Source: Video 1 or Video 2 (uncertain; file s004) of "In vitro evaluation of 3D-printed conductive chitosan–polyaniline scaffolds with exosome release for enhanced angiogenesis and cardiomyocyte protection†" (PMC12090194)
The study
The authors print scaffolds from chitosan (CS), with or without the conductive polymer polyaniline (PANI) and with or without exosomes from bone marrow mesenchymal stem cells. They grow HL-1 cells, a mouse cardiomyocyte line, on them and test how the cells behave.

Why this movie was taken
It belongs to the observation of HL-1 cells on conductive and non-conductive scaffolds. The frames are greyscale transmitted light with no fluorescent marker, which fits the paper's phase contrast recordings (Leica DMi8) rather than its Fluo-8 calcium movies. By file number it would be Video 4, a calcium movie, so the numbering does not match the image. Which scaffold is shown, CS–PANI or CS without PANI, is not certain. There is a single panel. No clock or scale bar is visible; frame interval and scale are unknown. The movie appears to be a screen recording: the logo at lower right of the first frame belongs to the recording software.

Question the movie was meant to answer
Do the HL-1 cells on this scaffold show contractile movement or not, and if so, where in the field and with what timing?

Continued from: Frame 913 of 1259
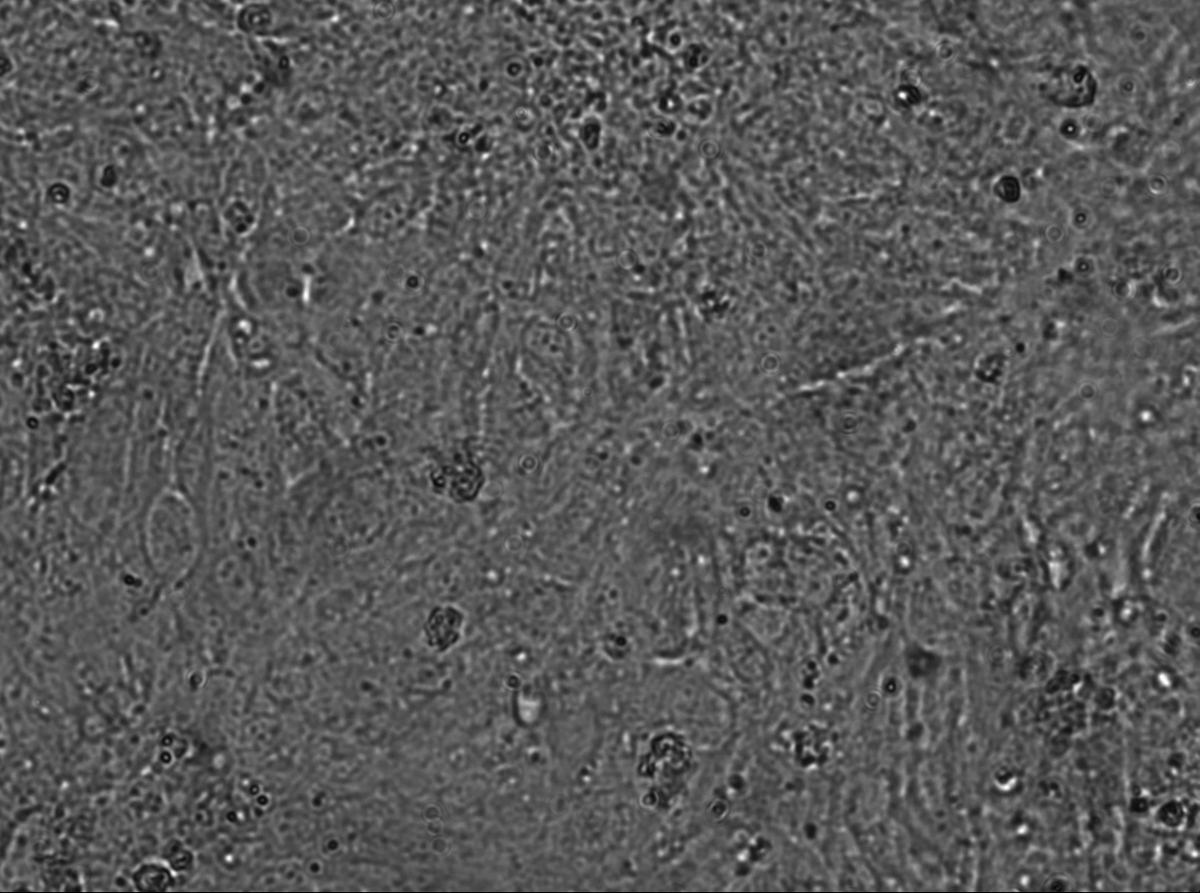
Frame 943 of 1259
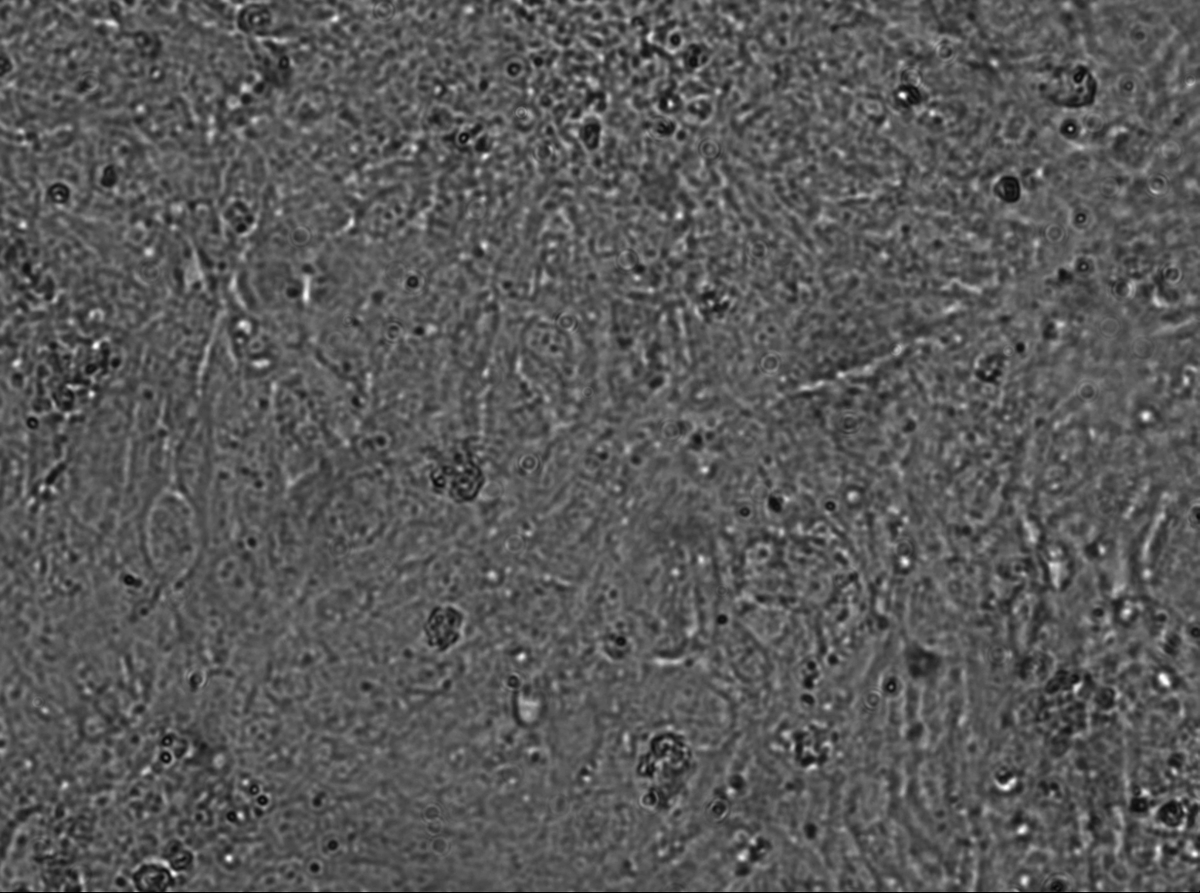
The HL-1 layer again shows no visible contraction. The two compact granular clusters, the beaded process leading to the upper one and the small dark granules scattered over the flat cells between them keep their spacing at every moment compared, five frames apart. The spindle-shaped outline and the long cell edge farther away also stay in place. The fine granules inside the cells change their arrangement only a little over so few frames, but more than in the shorter stretch before, as slow random movement would.

Together with the closely followed stretch just before, the cells have now been quiet for about forty frames. A beat that shortened and relaxed over more than a few frames should have displaced these markers, so only a faster twitch, or a rhythm with a longer pause, could have escaped. That narrows the timing but not the cause: the cells may not be firing, or may fire without enough calcium release or organised myofibrils to shorten against their attachments.

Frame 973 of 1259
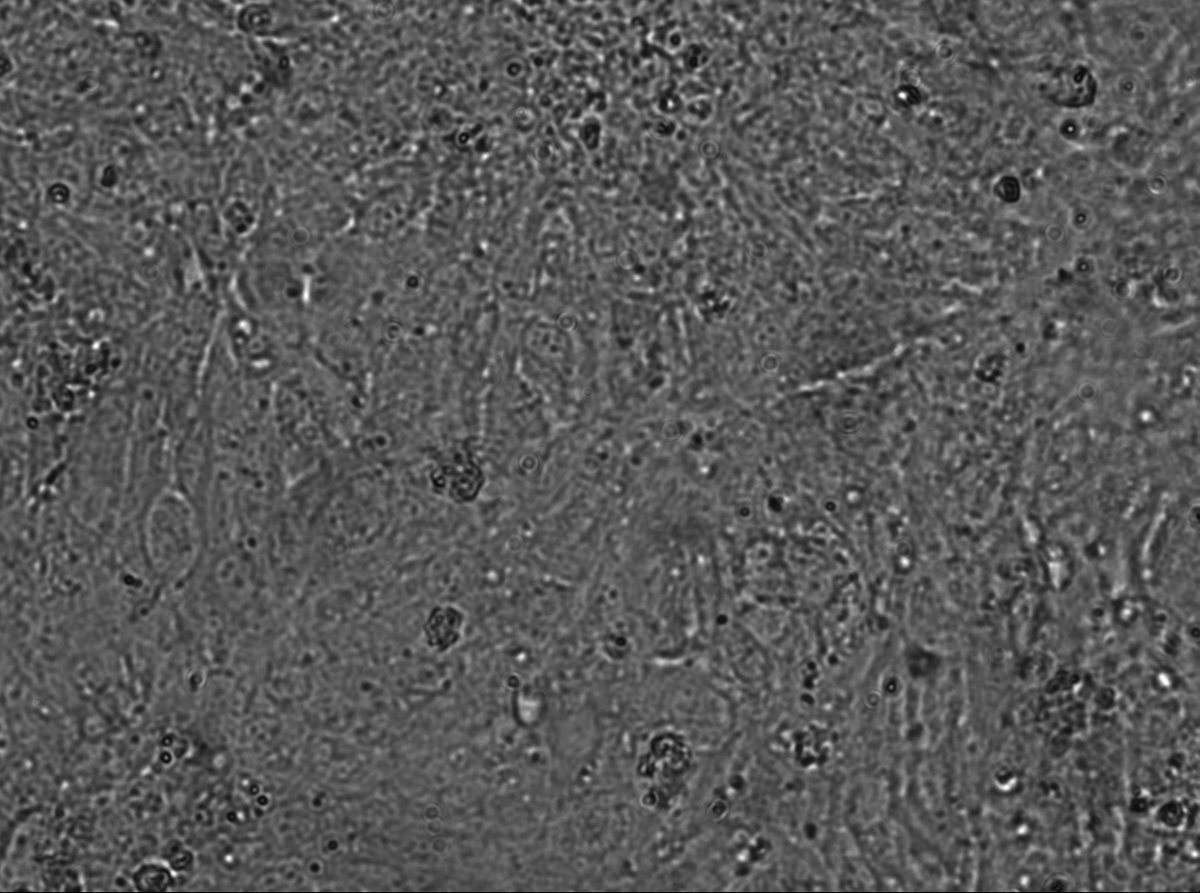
The HL-1 layer still shows no visible contraction. The vesicle-rich cell, the short parallel processes beside it and the curved membrane edge at their base keep their spacing at every moment compared, five frames apart, and so do the granular clusters on either side. These processes should shorten or bend if the cells bearing them pulled along their length, and the row of dark granules beside the vesicle-rich cell should shift with them, but neither happens.

The quiet stretch sampled at this close spacing or closer now spans about seventy frames, so a beat lasting more than about five frames and recurring within that span is unlikely here. A faster twitch or a longer pause remains possible, and without the frame interval neither limit converts to a beating rate. The cause is no clearer: absent firing and firing without effective shortening would look the same.

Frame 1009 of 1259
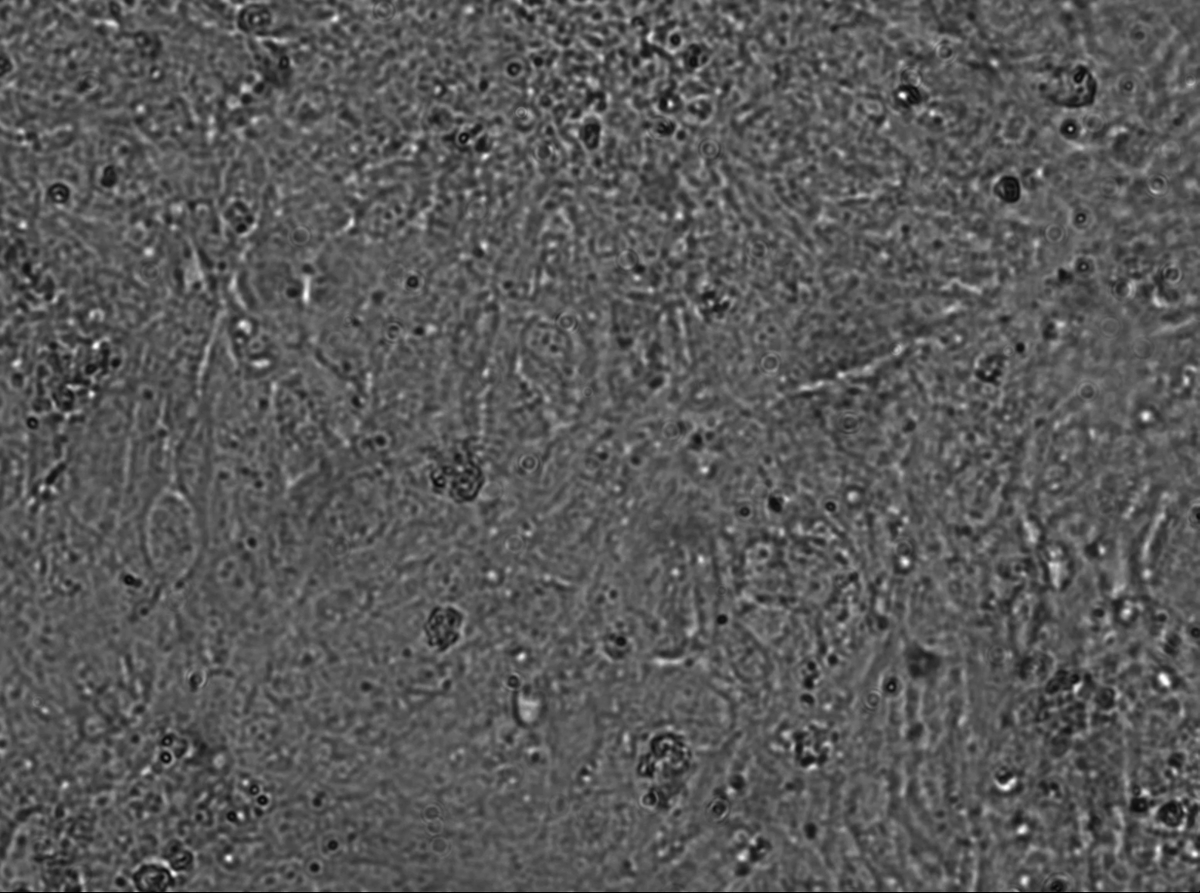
The HL-1 layer remains without visible contraction. The two compact granular clusters, the bright curved membrane edge with the short processes above it, and the larger cluster below that edge keep their spacing at every moment compared, six frames apart. The spindle-shaped outline and the long cell edge farther away also hold still, so neither a local twitch nor a pull passed between neighbours shows here. The fine granules in the cells go on rearranging slowly inside these fixed edges.

The closely followed quiet now spans a little over a hundred frames. A beat lasting longer than about six frames should have been caught in that span, so a slow rhythm would need a pause at least that long to escape; a quicker twitch still could. The cells stay spread and attached, which argues against visible detachment as the reason for the quiet, but does not show whether they fire.

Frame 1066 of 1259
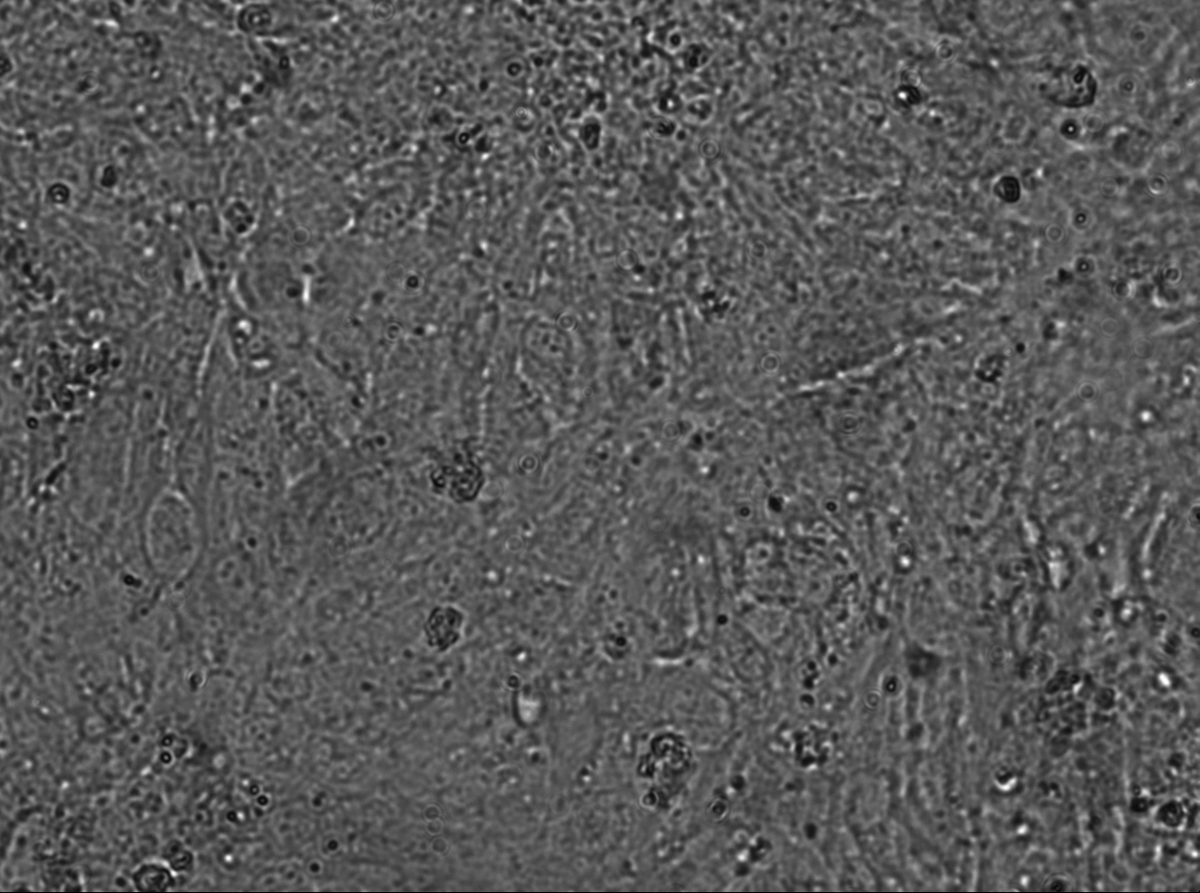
The HL-1 layer remains without visible contraction. The vesicle-rich cell, the row of dark granules along its flank, the parallel processes of the neighbouring cells and the curved membrane edge keep their spacing at every moment compared, as do the spindle-shaped outline and the long cell edge farther away. The granules inside and beside the vesicle-rich cell creep by only a small fraction of their width and share no direction. They look confined and restless, as in crowded cytoplasm, with no sustained run that would show transport.

These moments lie nine to ten frames apart, so a short twitch could be missed more easily than in the closer stretches. However, the spacing has varied across the recent intervals, and a regular beat would be unlikely to fall between the moments compared every time. Rare, brief twitches remain possible. The cells stay spread and attached, but whether they are not firing, or fire without effective shortening, is still unresolved.

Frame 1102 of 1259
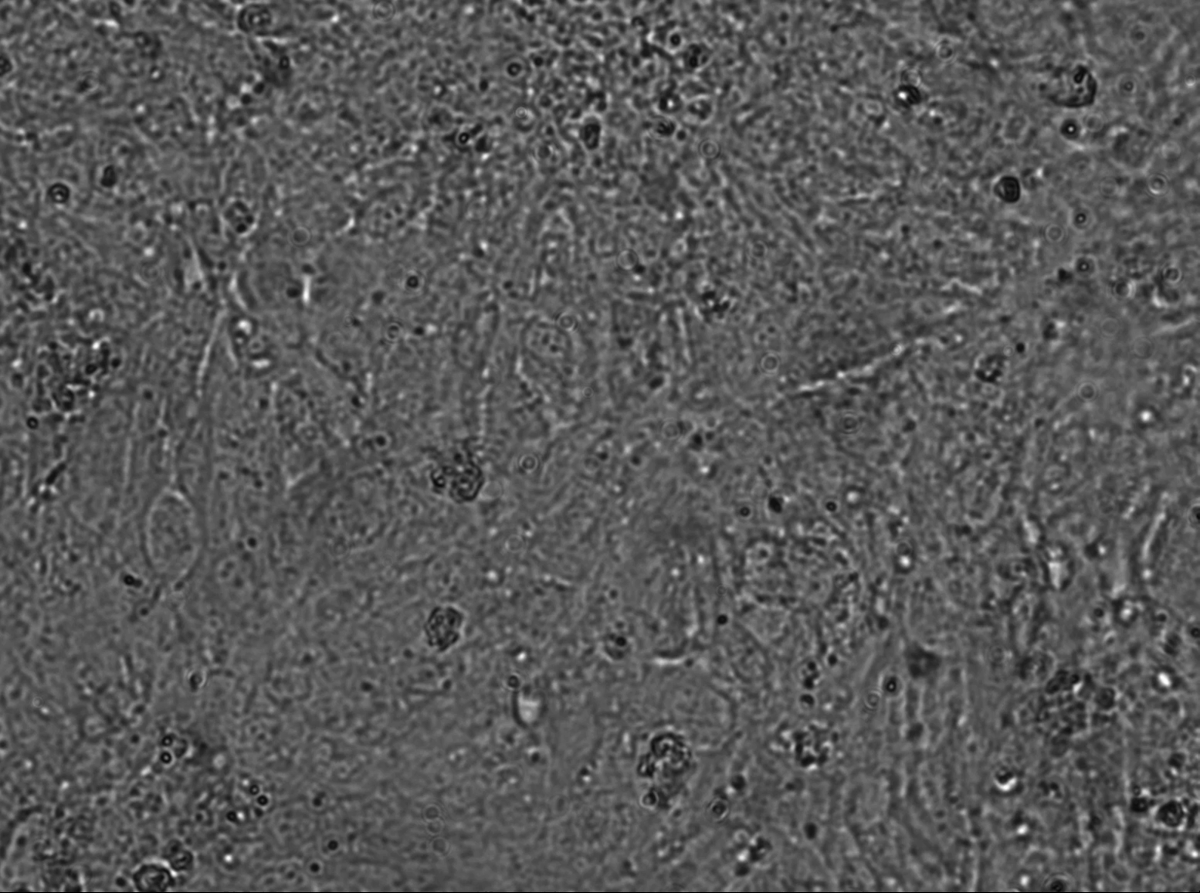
The HL-1 layer remains without visible contraction, now also in the crowded region beyond the vesicle-rich cell. There the long parallel processes, the dense granular cluster next to them and the bright, steep-edged cell margins above keep their spacing at every moment compared, six frames apart. Processes aligned like these would be expected to shorten or shift sideways if their cells pulled along them, and the loosely packed granules should move with them, but neither does. The slow rearrangement of fine granules elsewhere in the layer goes on without displacing any cell edge.

The cells have now stayed quiet for about two hundred frames sampled no more than ten frames apart, so a contraction outlasting that gap is unlikely in this span, while rare, faster twitches could still escape. Differences in cell crowding and alignment across the field have not revealed a local beating group. Whether the cells are electrically silent, or fire without effective shortening, remains unresolved.

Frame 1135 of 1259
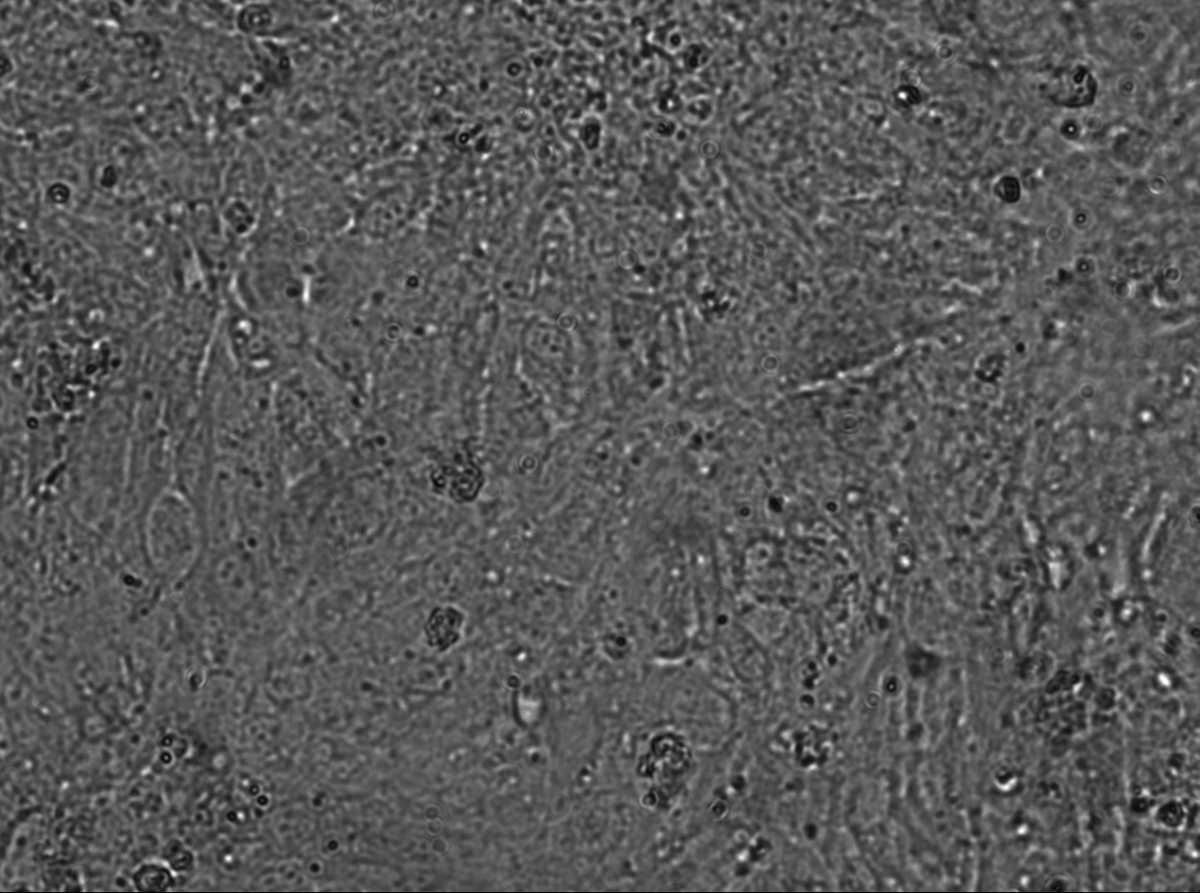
The HL-1 layer remains without visible contraction. In the crowded region, the dense granular cluster, the parallel processes next to it and the bright-edged cell margins above keep their spacing at every moment compared, five to six frames apart. The vesicle-rich cell and the spindle-shaped outline also hold still. The granules within the cluster keep their arrangement too, so neither a pull from the attached cells nor directed vesicle movement shows; the grains inside the spindle-shaped outline are more restless, but change places only slightly within it.

The closely sampled quiet now spans more than 230 frames and extends the case against a contraction outlasting the gaps between moments, though rare, faster twitches could still escape. The cells stay spread and attached without a visible slow change in shape, so there is no sign of gradually rising tension. Whether they are not firing, or fire without effective shortening, remains unresolved.

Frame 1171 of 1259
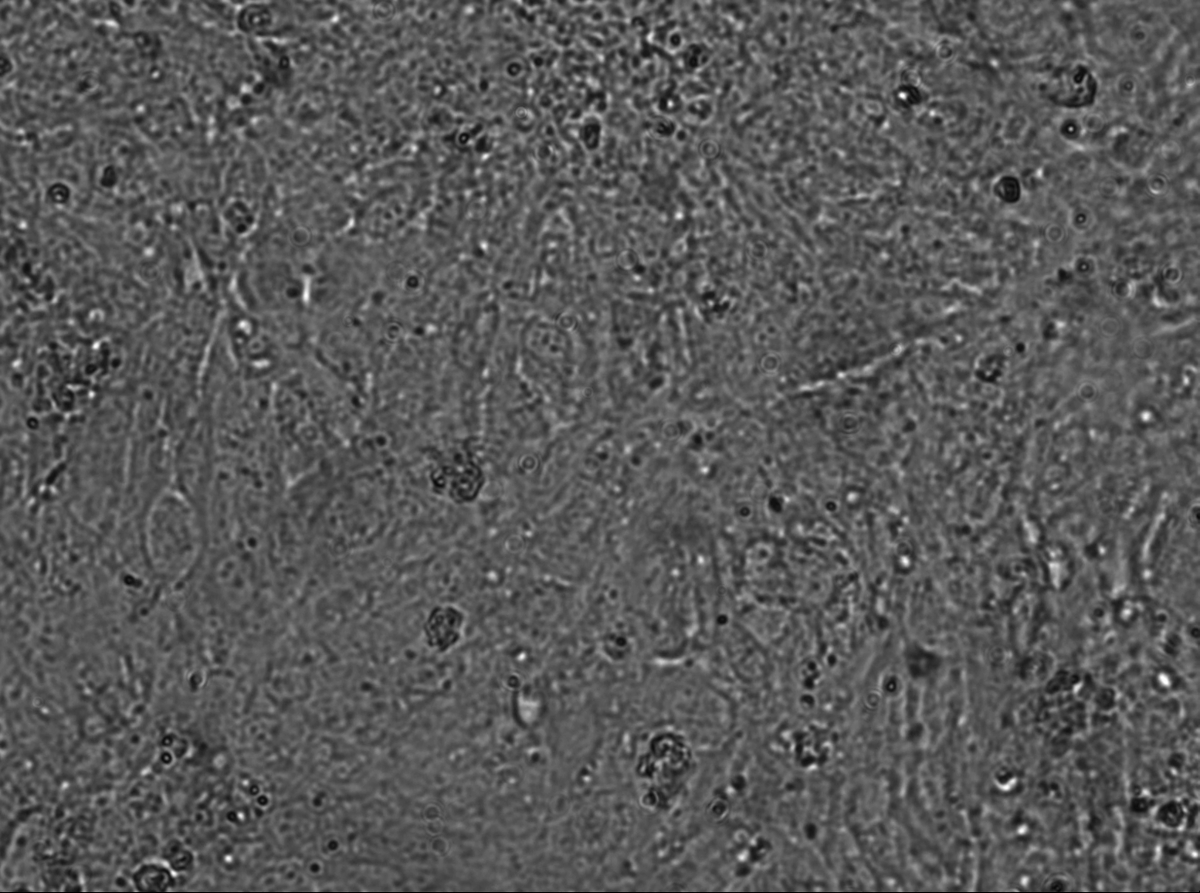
The HL-1 layer remains without visible contraction. The spindle-shaped outline, the process running into its upper end, the dark granules at its lower tip and the loose granular cluster beyond it keep their spacing at every moment compared, six frames apart, and the long cell edge and the vesicle-rich cell also hold still. Fine grains inside the spindle-shaped outline slowly shift against one another while the outline itself does not move.

The paired dark granules at the border of the loose cluster do not visibly jitter against each other or against the cells. They are therefore probably stuck to or held inside the cells rather than floating, which makes them fairer markers of any pull than the restless grains inside the cells. The closely sampled quiet now spans about 270 frames; rare twitches shorter than the gaps could still escape, and absent firing still cannot be told from firing without effective shortening.

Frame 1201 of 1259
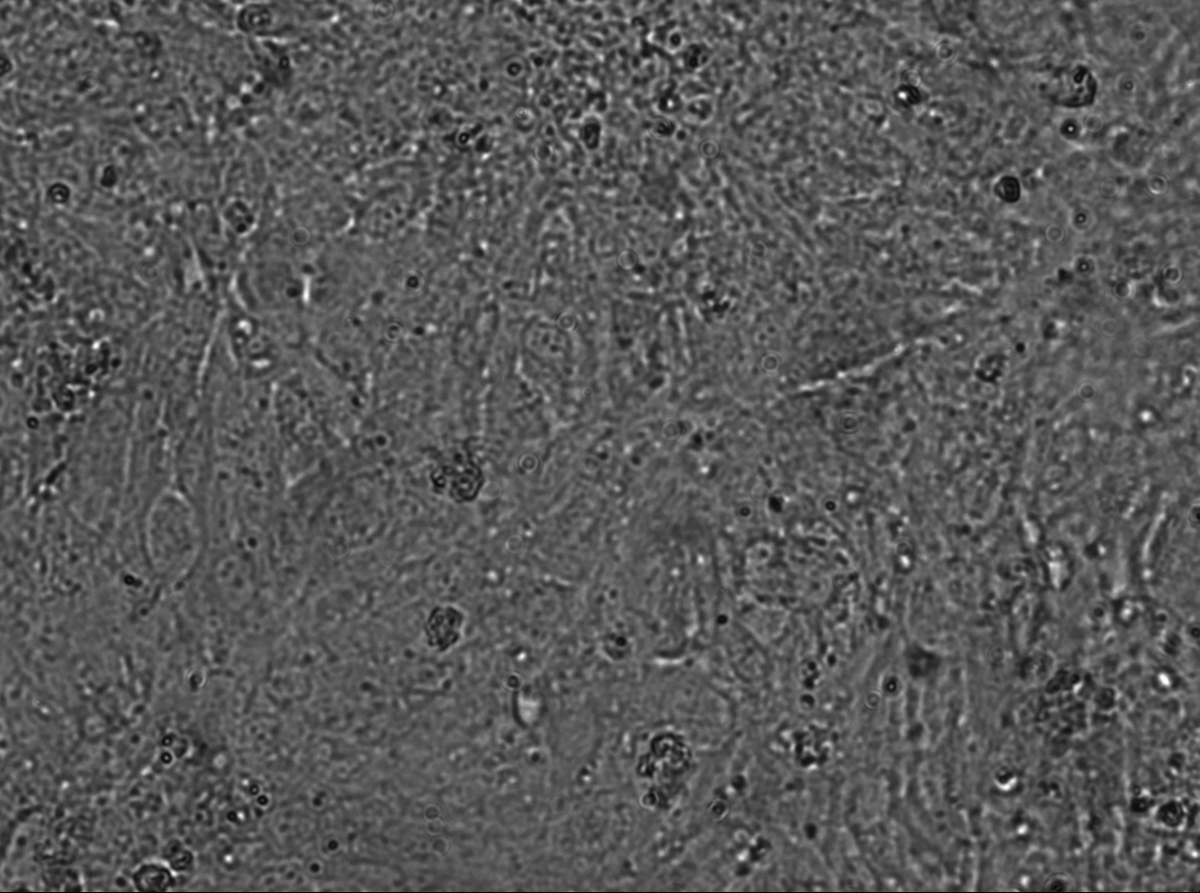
The HL-1 layer remains without visible contraction. The spindle-shaped outline, the elongated dark granule at its lower tip, the two compact clusters across the flat cells from it and the loose cluster below keep their spacing at every moment compared, five frames apart. The flat cells between these markers would have to shorten or stretch if either side pulled, so neither local shortening nor a pull passed through the layer shows here. Fine granules still rearrange a little inside the cells, independently of these markers.

The closely sampled quiet now spans about 300 frames, which further weakens the case for any contraction lasting longer than the gaps between moments; rare, faster twitches could still escape. The cells remain spread, with no slow change in shape that would suggest rising tension. Whether they are not firing, or fire without effective shortening, remains unresolved.

